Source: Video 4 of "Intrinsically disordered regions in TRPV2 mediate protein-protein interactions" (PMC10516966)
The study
The authors use high-speed atomic force microscopy (HS-AFM) to film single full-length rat TRPV2 channels, purified from yeast and reconstituted into soy polar lipid membranes on mica. Each channel is a tetramer. They ask where its flexible N- and C-terminal regions, missing from cryo-EM structures, are and what they do.

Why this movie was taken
It is one of four movies used to examine neighbouring channels over time. No cells, dyes or treatment; buffer is 20 mM Hepes, pH 8.0, 150 mM NaCl. Colour is height (brighter is higher), viewed on the intracellular side. In the paper's overview images dark background is mica and saturated white areas are probably unruptured vesicles; this is not stated for this movie. Left: single frames with clock in seconds. Right: 3 s time average. 1 frame/s, 0 to 233 s. Scale bar 10 nm according to the supplement.

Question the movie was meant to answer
How are neighbouring TRPV2 channels arranged, and what, if anything, happens in the spaces between them over time?

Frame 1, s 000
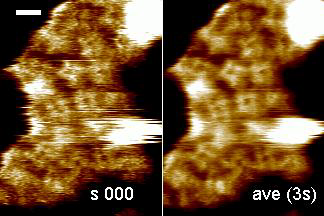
TRPV2 is a calcium-permeable, nonselective cation channel built from four subunits. Each subunit contributes membrane helices to a shared central pore, and a cytoplasmic skirt of ankyrin repeats surrounds the pore axis. In other work, heat and ligands such as cannabidiol open the channel. Here no agonist is present, so the pores are probably closed, although surface height cannot report gating. The flexible N- and C-terminal ends also lie on the cytoplasmic side, the face the tip is touching, and cryo-EM misses much of them because they have no fixed position; only a short N-terminal stretch has been traced, packed against a neighbouring subunit [PMC6794088]. The experiment asks whether the mobile segments reach into the gaps between channels.

At 0 s the channels sit crowded in a small membrane patch, probably bordered by bare mica. In the 3 s average, several near the middle resolve as roughly 10 nm rings of raised lobes around a lower centre, as expected for the cytoplasmic face of a tetramer. They lie side by side in short, irregular rows with narrow lower gaps, and some neighbours nearly touch. Taller material at the patch edge is probably vesicle or aggregate. The rings are ragged in the single scan, which could reflect mobile protein or scan noise. One time point cannot show whether anything bridges the gaps.

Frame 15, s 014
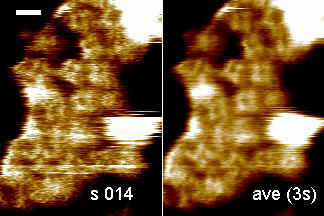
The channel cluster keeps its arrangement while the membrane patch gives way at its upper left margin. Two side-by-side pairs of TRPV2 rings near the middle stay in place for 14 s, and their lobes and lower centres recur from scan to scan. Free channels in a fluid bilayer would probably diffuse many nanometres in that time, so crowding, contact with neighbours or drag from the mica is probably holding them. Lobe brightness flickers between scans, but no lasting bridge appears across the gaps.

The margin changes abruptly. A low groove was already there at the start, and between the scans at 13 and 14 s it opens, roughly tripling the low area to about 90 square nanometres and nearly reaching the level of the surrounding background. A dimmer, probably channel-sized lump is left outside it. That depth and speed suggest lipid was lost or displaced within about one scan, not just that a flexible tail moved. Tip force on a weak edge is a plausible cause, though spontaneous rupture is also possible. The adjacent rings do not move into the space.

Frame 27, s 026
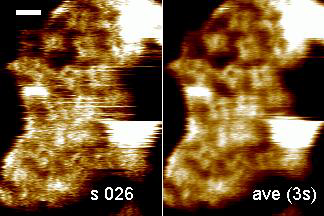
The channel cluster is rearranging locally, so its packing is looser than it first seemed. The small lump outside the marginal hole, perhaps a single channel, moves several nanometres inward and stands out more clearly, mainly after 20 s. At about 24 s a raised, channel-sized block on the hole's other side, just above the upper pair, also shifts about 2 nm into it, and the hole loses about half its area. The hole therefore closes from both sides, which favours displaced protein and lipid over permanent loss. A second low gap, just left of the middle rings, deepens by 18 s, stays open through 22 s, then partly refills. Such reversible opening fits a mobile bilayer with shifting neighbours, although tip force could drive it.

The upper middle pair of TRPV2 rings holds its place, whereas the lower pair loses definition from about 22 s, its right member becoming dimmer and its left merging with raised material beside it. That material could be mobile termini or channels crowding closer, but strong scan streaks at 26 s also blur this region. No discrete strand linking two rings can be traced.

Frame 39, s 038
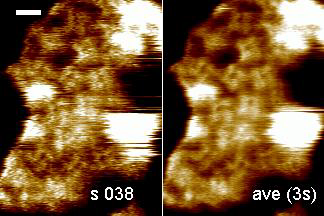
The middle channels hold their neighbour relationships while the looser membrane around them keeps reshaping. The upper pair of TRPV2 rings stays side by side through 38 s, and its right member shows distinct lobes around a low centre at 36 s. At 28 s the lower pair's left member is again a compact, squarish ring with a fainter companion, so its blurring at 26 s was at least partly scan streaks rather than merging. The companion later fades into the margin, perhaps tilting, sinking or becoming too mobile to resolve.

Near the upper left margin, the channel-sized lump loses height while the low groove outside it fills, probably as lipid or protein spreads there. The hole below the lump persists, so this part of the patch has not simply healed. Tall edge material also changes shape, probably soft vesicle or aggregate pushed by the tip. Gaps between rings vary in height, but no strand persists long enough to count as a bridge.

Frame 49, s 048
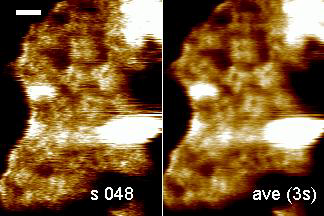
A third TRPV2 channel is pulling away from the membrane on one side, so it now stands out clearly beside the upper pair. This channel sits just above the pair, roughly over the space between its members, where a lobed block already lay, and from about 45 s it resolves as a squarish ring. Between about 44 and 48 s it moves roughly 2 nm toward the hole on its left, which narrows, while a new groove opens on its right and grows from under 10 to about 35 square nanometres. The upper pair stays still, so this is a shift of one channel against its neighbours. Lipid or less ordered protein probably has not filled in behind it; tip force could contribute. Contact with the pair may limit its travel, but touching lobes cannot be told from flexible termini linking them.

The pair's right member stands taller from about 45 s, perhaps from tilting or rearranged cytoplasmic segments. Below, tall edge material flattens and tapers, probably a soft vesicle deforming. The raised band beside it, obscuring the lower channels, shares its scan lines, so it may be tip feedback rather than a bridge.

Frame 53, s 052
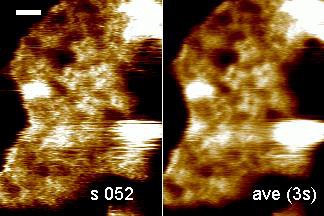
The third TRPV2 channel is shifting in its socket between two low gaps, so the membrane around it remains mobile. Relative to the upper pair, which holds its place, it moves back about 2 nm away from the left-hand hole, mostly by 52 s. That hole nearly doubles in area, while the groove on its other side closes almost completely. The channel has thus reversed its move of a few seconds earlier, exchanging one low space for the other. A small channel displacement, with lipid flowing around it, would explain both, although tip force could have nudged it.

The lower pair's companion reappears by 50 s and shows a bright lobe at 52 s, so its earlier fading was reversible and not loss. Meanwhile, the tall edge material, probably vesicle, retreats after 50 s, and a low gap opens beneath the companion. The raised band fades beside it but persists farther inward, so that part is probably real material and not just tip feedback. Raised links between paired rings flicker from scan to scan; mobile termini are possible, but no lasting bridge is resolved.

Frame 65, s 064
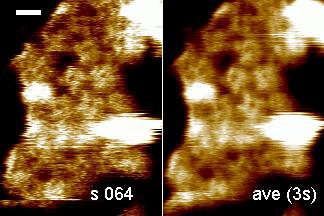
The upper pair of TRPV2 channels keeps its packing while membrane at the patch margin gives way. Both rings stay side by side for the full 12 s, and by 64 s the average resolves a low centre in each and a narrow lower gap between them. The right member has lost the extra height it gained around 45 s, so that rise was reversible, perhaps from tilting or mobile cytoplasmic segments. The separation argues against a permanent bridge, although brief contacts could escape detection at one scan per second.

The lower pair's left member shows a ring around a low centre near 60 s, while its companion's bright lobe fades within a few seconds, so it remains less ordered or less stable.

The largest changes come at 62 to 64 s: the upper left margin recedes, and the lower left margin becomes rounded as a nearby pit disappears. Lipid or protein probably retracted and spread there, possibly pushed by the tip. The third channel and its left-hand hole persist. Tall edge material, probably vesicle, extends inward at 64 s and covers the gap beneath the companion.

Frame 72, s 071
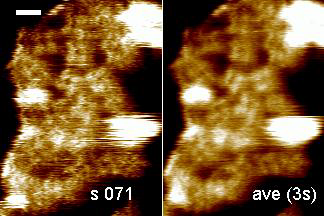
The third TRPV2 channel has moved back toward its left-hand hole, reopening the groove behind it. Between about 64 and 68 s it shifts roughly 2.5 nm relative to the upper pair; the groove that had largely filled by 52 s reopens from about 66 s, and the hole shrinks to about half its area. This repeats the pairing seen at 48 s, so the channel seems to shuttle between two positions while lipid or mobile protein follows, although tip force may contribute. It now sits in a raised column between the two low gaps.

The upper pair stays below this column. Its left ring is clear near 66 to 68 s, then the gap between the two rings becomes shallower around 70 to 71 s. By 71 s their outlines are uneven, so mobile termini remain possible but a stable bridge is not shown.

The upper left margin spreads outward again by 71 s, so its recession at 62 to 64 s was reversible. In the lower patch, separate pits broaden into a shallow trough while material builds up at the lower left corner, probably through local redistribution.

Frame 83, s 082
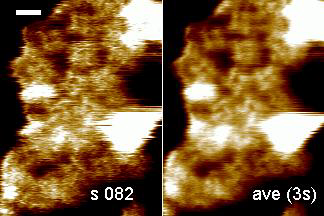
The third TRPV2 channel becomes more isolated as low membrane opens around it. The gaps on either side persist, and by 80 to 82 s a groove also cuts across the raised column on its far side from the upper pair, leaving a squarish, channel-sized block. A thin low line also separates it from the pair through much of the interval, which weakens the earlier idea that contact or linked termini hold it there. Lipid or mobile protein probably drained from these spaces, although tip force could help.

The upper pair keeps its spacing, but the gap between its rings is shallower through this interval than near the start, about 80% of lobe height in averages over many scans compared with about 60% at 15 s. The change lasts longer than scan-to-scan flicker, so mobile termini, lipid or turned lobes may be filling part of the gap; it never reaches lobe height as a stable strand.

The tall edge material, probably vesicle, changes from a flattened mass to a downward-pointing wedge mainly after 78 s, suggesting a soft body deforming or shifting. The raised material over the lower pair still hides its rings.

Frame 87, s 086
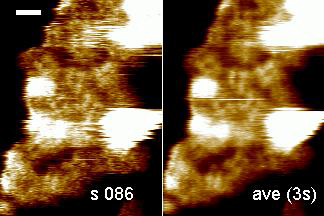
The upper pair of TRPV2 channels begins to shear as the membrane beyond it gives way within about one scan. Through 85 s the third channel remains a squarish block between its two gaps, and the pair's left ring is especially clear around a low centre. From about 84 s the right ring starts to slide past the left one toward the third channel, by about 1 nm at 86 s. By then the upper left margin has retreated several nanometres, and low areas form a nearly continuous band along the pair's outer side. Lipid or less ordered protein probably withdrew, as at 62 to 64 s. Tall material, probably vesicle, spreads inward across the same scan lines, so tip disturbance is a strong alternative.

The third channel is now a dim, shortened remnant. It could have tilted, sunk or moved, but scan distortion may have cut it short; its loss is not shown.

Between the pair and the tall lump on its left, a small gap opens around 84 to 85 s and fills by 86 s, and the pit below the lump also becomes shallower. Both look like local redistribution. The rings still show no lasting bridge.

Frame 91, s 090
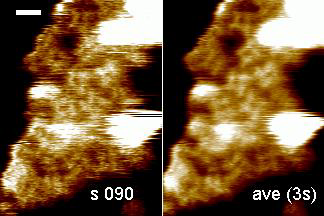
The channel cluster repacks around the disturbance, and the third TRPV2 channel survives it. Its dim remnant at 86 s becomes a squarish, lobed block again by 87 to 88 s, so tilting, brief displacement or scan distortion explains that dimming better than loss. Between about 88 and 90 s it moves nearly 3 nm away from its left-hand hole, which deepens, while the groove on its other side fills and its outline merges with raised material there. The same pairing of changes was seen at 52 s, which suggests the channel shifts within a loose socket as lipid or mobile protein flows around it.

The upper pair shears further: by 88 to 90 s its right ring has slid about 2.5 nm along the left one toward the third channel, with little change in spacing. The left ring has also turned by roughly 20° since 80 s. In other membrane-protein clusters filmed this way, tetramers also turn against their neighbours, more freely in some lipids [PMC12412613], though here the tip may have driven it.

The upper left margin spreads outward again, and the trough in the lower patch becomes shallower, so both sites remain reversible. The tall lump flattens while the pit below it reopens, probably soft material yielding to the tip. Flicker in the pair's gap cannot be told from scan noise.

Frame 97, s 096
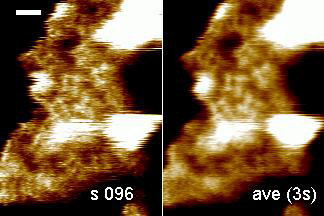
The patch is losing its outer edge beside the channels, while the channel cluster stays together. The pit below the tall left-hand lump deepens, then by 95 to 96 s breaks through to the outside as a notch, and the small raised mass just below it disappears. Lipid or mobile protein at this thin rim probably retracted or was dragged off. The lump changes from a flattened mass to a compact, rounded one from 94 s, when a scan line across its base shows a tip disturbance, so tip force is a likely trigger.

The lower left margin spreads outward as its tall corner flattens, which suggests material redistributing along the edge. Raised material over the lower pair joins the tall edge mass at 95 s and still covers much of these channels, although a few lobes show just above it.

The third channel stands out again as a lobed block beside its hole from 92 s, turned by roughly 35° from its orientation near 80 s. The upper pair keeps its sheared arrangement, with low centres and a gap in the average at 96 s, so no lasting bridge formed during the repacking.

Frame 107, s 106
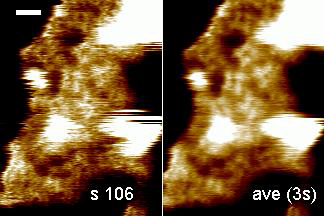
The patch rebuilds the outer edge it seemed to be losing, so the thinning at 96 s was again reversible. The notch below the left-hand lump is still open at 99 s, then fills gradually until a continuous rim bounds it at 106 s. Meanwhile the lump shrinks and shifts outward, and a faint groove between it and the upper pair, visible from about 101 s, deepens quickly at 105 to 106 s. Lipid or mobile protein probably moved from the inner side of the lump to its outer side, perhaps pushed by the tip.

The raised band over the lower pair separates from the tall edge mass by 98 s and gathers into a compact mound. That behaviour suits soft vesicle or aggregate better than linked termini. As it gathers, the lower pair's left ring becomes legible again just above it, by about 103 s and in its original position below the upper pair, so this channel stayed in the membrane throughout. A second ring lies farther out, where a ragged block lay at the start.

The upper pair stays put even as membrane beside it opens. Its left ring is distinct around a low centre at 103 s, so the lump was not what held it there.

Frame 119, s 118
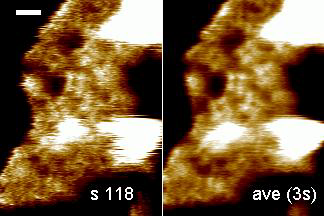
The left-hand lump is losing height and its attachment to the cluster, while the upper pair of TRPV2 channels holds its place beside a deepening hole. The lump drops in two steps, at about 105 to 107 s and again after 116 s, to roughly the height of the channels, which suggests that overlying soft material left or spread; a single channel could remain, but no ring is resolved. The gap on its inner side becomes a compact hole, nearly at background level by about 112 s, and a groove opens along its upper side, so lipid or mobile protein probably drained away, possibly pushed by the tip.

The mound over the lower channels flattens and elongates. Just above it, the two lower rings with low centres are clearer in the 118 s average. The upper left ring now lies about 11 nm from the ring below it, compared with 13 nm near the start, and the space between them is shallower, at about three quarters of lobe height in longer averages. Closer packing could do this, with or without termini meeting there.

The third channel again shows lobes around a low centre beside its lasting hole. The upper pair's left ring is distinct at 108 and 118 s, and its own gap to the right ring stays low.

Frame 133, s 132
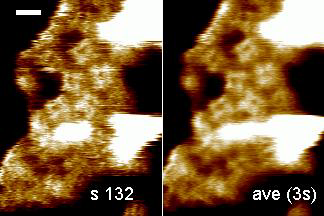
The lower TRPV2 channels survived the disturbance. As the mound beside them contracts into a compact block, mainly from 125 s, two channel-sized rings with low centres are clear below the upper pair. The one directly below the pair is the original lower pair's left member, which kept its position; the other lies about 12 nm farther out, and the original companion remains a dimmer block on the opposite side. Together with the upper pair and third channel, now a squarish ring with a low centre, these make a cluster of six sites, five of them clear rings. Neighbouring centres lie roughly 10.5 to 13 nm apart, little more than one channel's width, so facing lobes nearly touch.

The upper left ring and the ring below it are the closest, and the raised contact between them persists through the interval, while the space between the upper right ring and that same lower ring stays deep. The contact tracks how near the channels are, so touching lobes explain it as well as linked termini would.

The cluster holds while its surroundings yield: by 132 s the hole beside the upper left ring widens and the lump beyond it dims and moves slightly outward. A small raised mass appears on the rim beside the mound by about 130 s, probably soft material displaced there. The mound is still separate from the tall edge mass at 132 s; the link in the average comes from later scans that it includes.

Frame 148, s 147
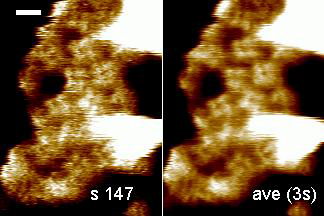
The mound beside the lower TRPV2 channels has joined the tall edge mass, which fits soft vesicle better than protein. The compact block is separate at 133 s and joined in the next scan, as the edge mass reaches across its position. That mass then partly withdraws, leaving patchy, roughly channel-height membrane by 147 s.

The six-site cluster keeps its layout, and the upper left ring remains in contact with the ring directly below it. The third channel is a clear ring to about 137 s, then blurs as it begins to turn and drift toward its left-hand hole and the groove on its other side reopens. The ring below the upper pair, the original lower pair's left member, loses its low centre and from about 140 s becomes a compact raised spot that recurs through 147 s. Cytoplasmic termini may be gathering there, the channel may have tilted, or the tall mass along the same scan lines may be interfering; the spot does not form a traceable bridge. The outer lower ring beside it keeps its low centre.

The left-hand lump fades into a low rim by about 140 s. The rim stays thin, leaving a compact hole, now at background level, beside the upper left ring.

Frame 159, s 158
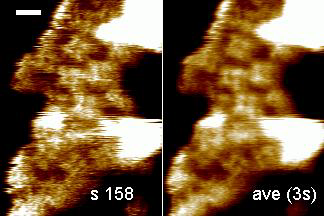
The third TRPV2 channel turns and moves within its socket while low spaces around the cluster fill and a new edge opens. It is a clear ring around 151 to 154 s. By 158 s it lies about 1 nm nearer its left-hand hole than at 147 s, about 2 nm nearer than at 132 s, and it has turned by roughly 30° since 147 s. The hole has largely filled while its other groove stays low. Movement and turning together strengthen the loose-socket idea, because a firmly linked channel could do neither.

The compact hole beside the upper left ring lasts through 156 s, but by 158 s dim membrane occupies much of it and its thin lower wall has opened into a notch to the outside. That wall had already thinned around 149 to 153 s, so lipid or mobile protein probably moved from a weak rim into the hole, with tip force a possible trigger. The margin retreats to the outer lower ring, which sinks toward the surrounding membrane and is now indistinct. It may have tilted or left the cluster.

The upper channels keep their packing. A small raised mass on the rim below grows tall by 156 s, then spreads sideways, probably displaced soft vesicle or aggregate. The raised spot in the ring below the upper pair becomes less compact, as mobile termini might, but no lasting bridge is resolved.

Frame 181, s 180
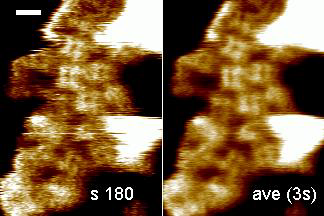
The TRPV2 cluster becomes better defined while softer material around it thins and spreads, but it has lost the outer lower ring, whose site stays low. From about 173 s the upper pair sharpens, and at 180 s the left ring shows two raised sides around a low centre, separated from its neighbour by a narrow gap. The ring below the pair has regained distinct lobes around a low centre, so its compact form was reversible, and its original companion is again a small block beside it. No traceable strand persists between rings.

The third channel has drifted about 1 nm farther from its starting side and now sits above the upper left ring, not over the space between the pair, where it lay near 50 s. It stands in a narrow membrane neck, because the margin beside it retreats gradually from about 165 s and absorbs its left-hand hole.

The hole beside the upper left ring reopens by 162 s behind a thin rim, so the filling at 158 s did not last. The rim mass flattens by 165 s, and the raised band over the lower patch clears by 173 s. Roughly channel-sized blocks separated by pits then emerge; they could be uncovered channels, but none forms a clear ring. The tall edge mass, probably vesicle, again draws into a wedge, perhaps under tip force.

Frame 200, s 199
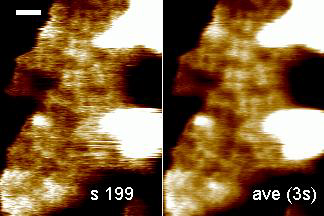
Membrane is spreading back around the TRPV2 cluster, so the channels look less isolated although their layout is unchanged. Beside the third channel, the upper left margin advances outward from about 190 s and widens the narrow neck, while its other groove becomes shallower. The deepest pit in the lower patch fills over roughly 183 to 190 s. Lipid or mobile protein probably flows into these low spaces, and the channel-sized blocks seen there at 180 s lose their outlines. The rim around the hole beside the upper pair dims as the hole persists, so filling is not uniform.

The upper pair keeps its spacing, and its left ring shows lobes around a low centre from 193 to 199 s. The low strip between the pair and the ring below keeps nearly the same mean height from 183 to 199 s; small raised patches come and go within it, no more than scan noise would produce. No discrete strand appears, and the lower companion has blurred.

The rim mass contracts into a compact, tall spot by 190 s. The tall edge mass, probably vesicle, rounds up and extends inward, consistent with soft material yielding to the tip.

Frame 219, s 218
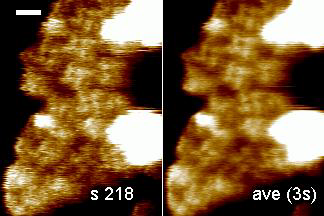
Membrane at the patch edge draws inward and thickens, so the hole beside the upper pair of TRPV2 channels closes to a shallow hollow. Dim material enters it from about 205 s. By 208 s the thin outer rim has pulled in several nanometres and risen, and by 218 s its lower end is a block of nearly channel height. Lipid or mobile protein probably gathered there, possibly swept by the tip; a migrating channel is possible, but no ring is resolved.

The upper pair keeps its spacing: its left ring is clear at 205 s, its right near 212 to 215 s. The right ring is losing height, however, while the left is not. The strip separating the pair from the ring below stays low throughout, so no stable bridge forms there.

Between that lower ring and the rim mass, a groove lasting to 212 s fills by 218 s with a low block. This is where the outer lower ring stood until about 156 s, so a channel may be returning or rising there, though lipid or soft material would look the same. Meanwhile the tall edge mass, probably vesicle, withdraws and leaves a compact raised block, either soft residue or an uncovered channel.

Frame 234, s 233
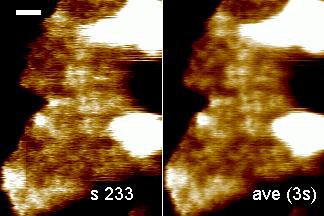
The TRPV2 cluster ends the movie only partly legible, as its upper right ring fades and membrane at its outer edge thins again. The upper right ring falls well below its neighbour's height from about 223 s and is only a dim outline at 233 s, whereas the upper left ring still shows lobes around a low centre. The right ring may have tilted or sunk. Tall edge material, probably vesicle, stretches inward from about 226 s across nearby scan lines and toward the third channel, which is no longer a clear ring, so tip disturbance could account for part of this.

The rim block beside the upper pair loses height from about 223 s and is dim by 233 s, which favours temporarily gathered lipid or mobile protein over a settled channel. The lower left margin also draws inward, mostly by 226 s, as the corner below stays tall. The raised material where the outer lower ring once stood brightens to a compact spot, without a ring.

The strip between the upper left ring and the ring below stays lower than both. Over 233 s, rapid flicker in the spaces between neighbours is no larger than flicker on the lobes themselves, but slower filling and opening over tens of seconds accompanies the channels' shifts. Flexible termini meeting there would fit, but lipid, touching lobes and tip force remain alternatives, and no lasting bridge is resolved.

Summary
TRPV2 is a four-subunit cation channel with a cytoplasmic skirt around its pore axis and flexible termini on the face scanned here. Without agonist its pores are probably closed, and height cannot report gating. At 0 s, two pairs of roughly 10 nm rings sit close together, with a lobed block above the upper pair that becomes clear as a third channel by about 45 s. The upper pair stays 11 to 12 nm apart throughout, though its right ring fades after about 223 s. Soft material hides the lower pair from about 71 s, but its left ring is legible again in place by about 103 s, with an outer ring beside it that fades at about 156 s.

The cluster holds together but is not rigid. Between 84 and 90 s the upper right ring slides about 2.5 nm past the left one, which turns by roughly 20°. The third channel shuttles 2 to 3 nm at about 48, 52, 66 and 89 s, then turns and drifts until it lies above the upper left ring by 180 s, about 6 nm from where it began. The surrounding membrane opens and refills: a hole opens within one scan at 14 s, and another beside the upper left ring is nearly background-deep by 112 s and a hollow by 218 s. Lipid or mobile protein probably moves through these spaces. Tip force may drive much of this, as it may the reshaping of the tall edge material, probably vesicle.

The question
The movie answers this partly. It shows the arrangement fairly well: neighbouring TRPV2 rings lie side by side with centres roughly 10.5 to 13 nm apart, facing lobes nearly touching. The packing is local and irregular, not an established lattice.

Rapid flicker in the gaps is about as large as flicker on the lobes and hardly carries over from one scan to the next, so single-scan links are not evidence of contact. Slower changes exceed that noise. The gap within the upper pair fills to about 80% of lobe height near 75 s, from about 60% at 15 s, and is again near 60% from 105 to 155 s. The space between the upper left ring and the one below rises from about 45% early on to 65 to 77% between about 75 and 155 s, as their centres draw from 13 to about 10.5 nm apart; the space to the upper right ring mostly stays near half of lobe height. This is contact or crowding that lasts tens of seconds, but touching lobes, lipid and flexible termini cannot be separated. No discrete lasting strand is resolved.

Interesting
1. The channels pack in staggered rows: at 0 s the lower left ring lies below the space between the upper two, and the third channel sits similarly above them near 50 s. That stagger is not fixed, since the third channel later lies over the upper left ring. Confidence is moderate for the geometry, low for any lock between lobes. Mapping centres and orientations across many patches, with and without the termini, would test this.

2. The third channel moves in a loose socket, with the gap on one side opening as the other closes at about 48, 52, 66 and 89 s. From about 138 to 162 s it also turns by roughly 55°, although fourfold symmetry leaves the direction uncertain. In other clustered membrane proteins, turning against neighbours depends on the lipid [PMC12412613]. Confidence is good that it moves, low that this is spontaneous, because the 86 to 90 s repacking coincides with inward spread of tall material. Tracking at different tip forces and lipid-to-protein ratios would help.

3. The ring directly below the upper pair becomes a compact spot (about 140 to 147 s), then shows lobes again by 180 s. Termini may gather over the centre, or the channel may tilt. Confidence is low. Terminal deletions or bound antibody fragments, imaged faster, could distinguish these.

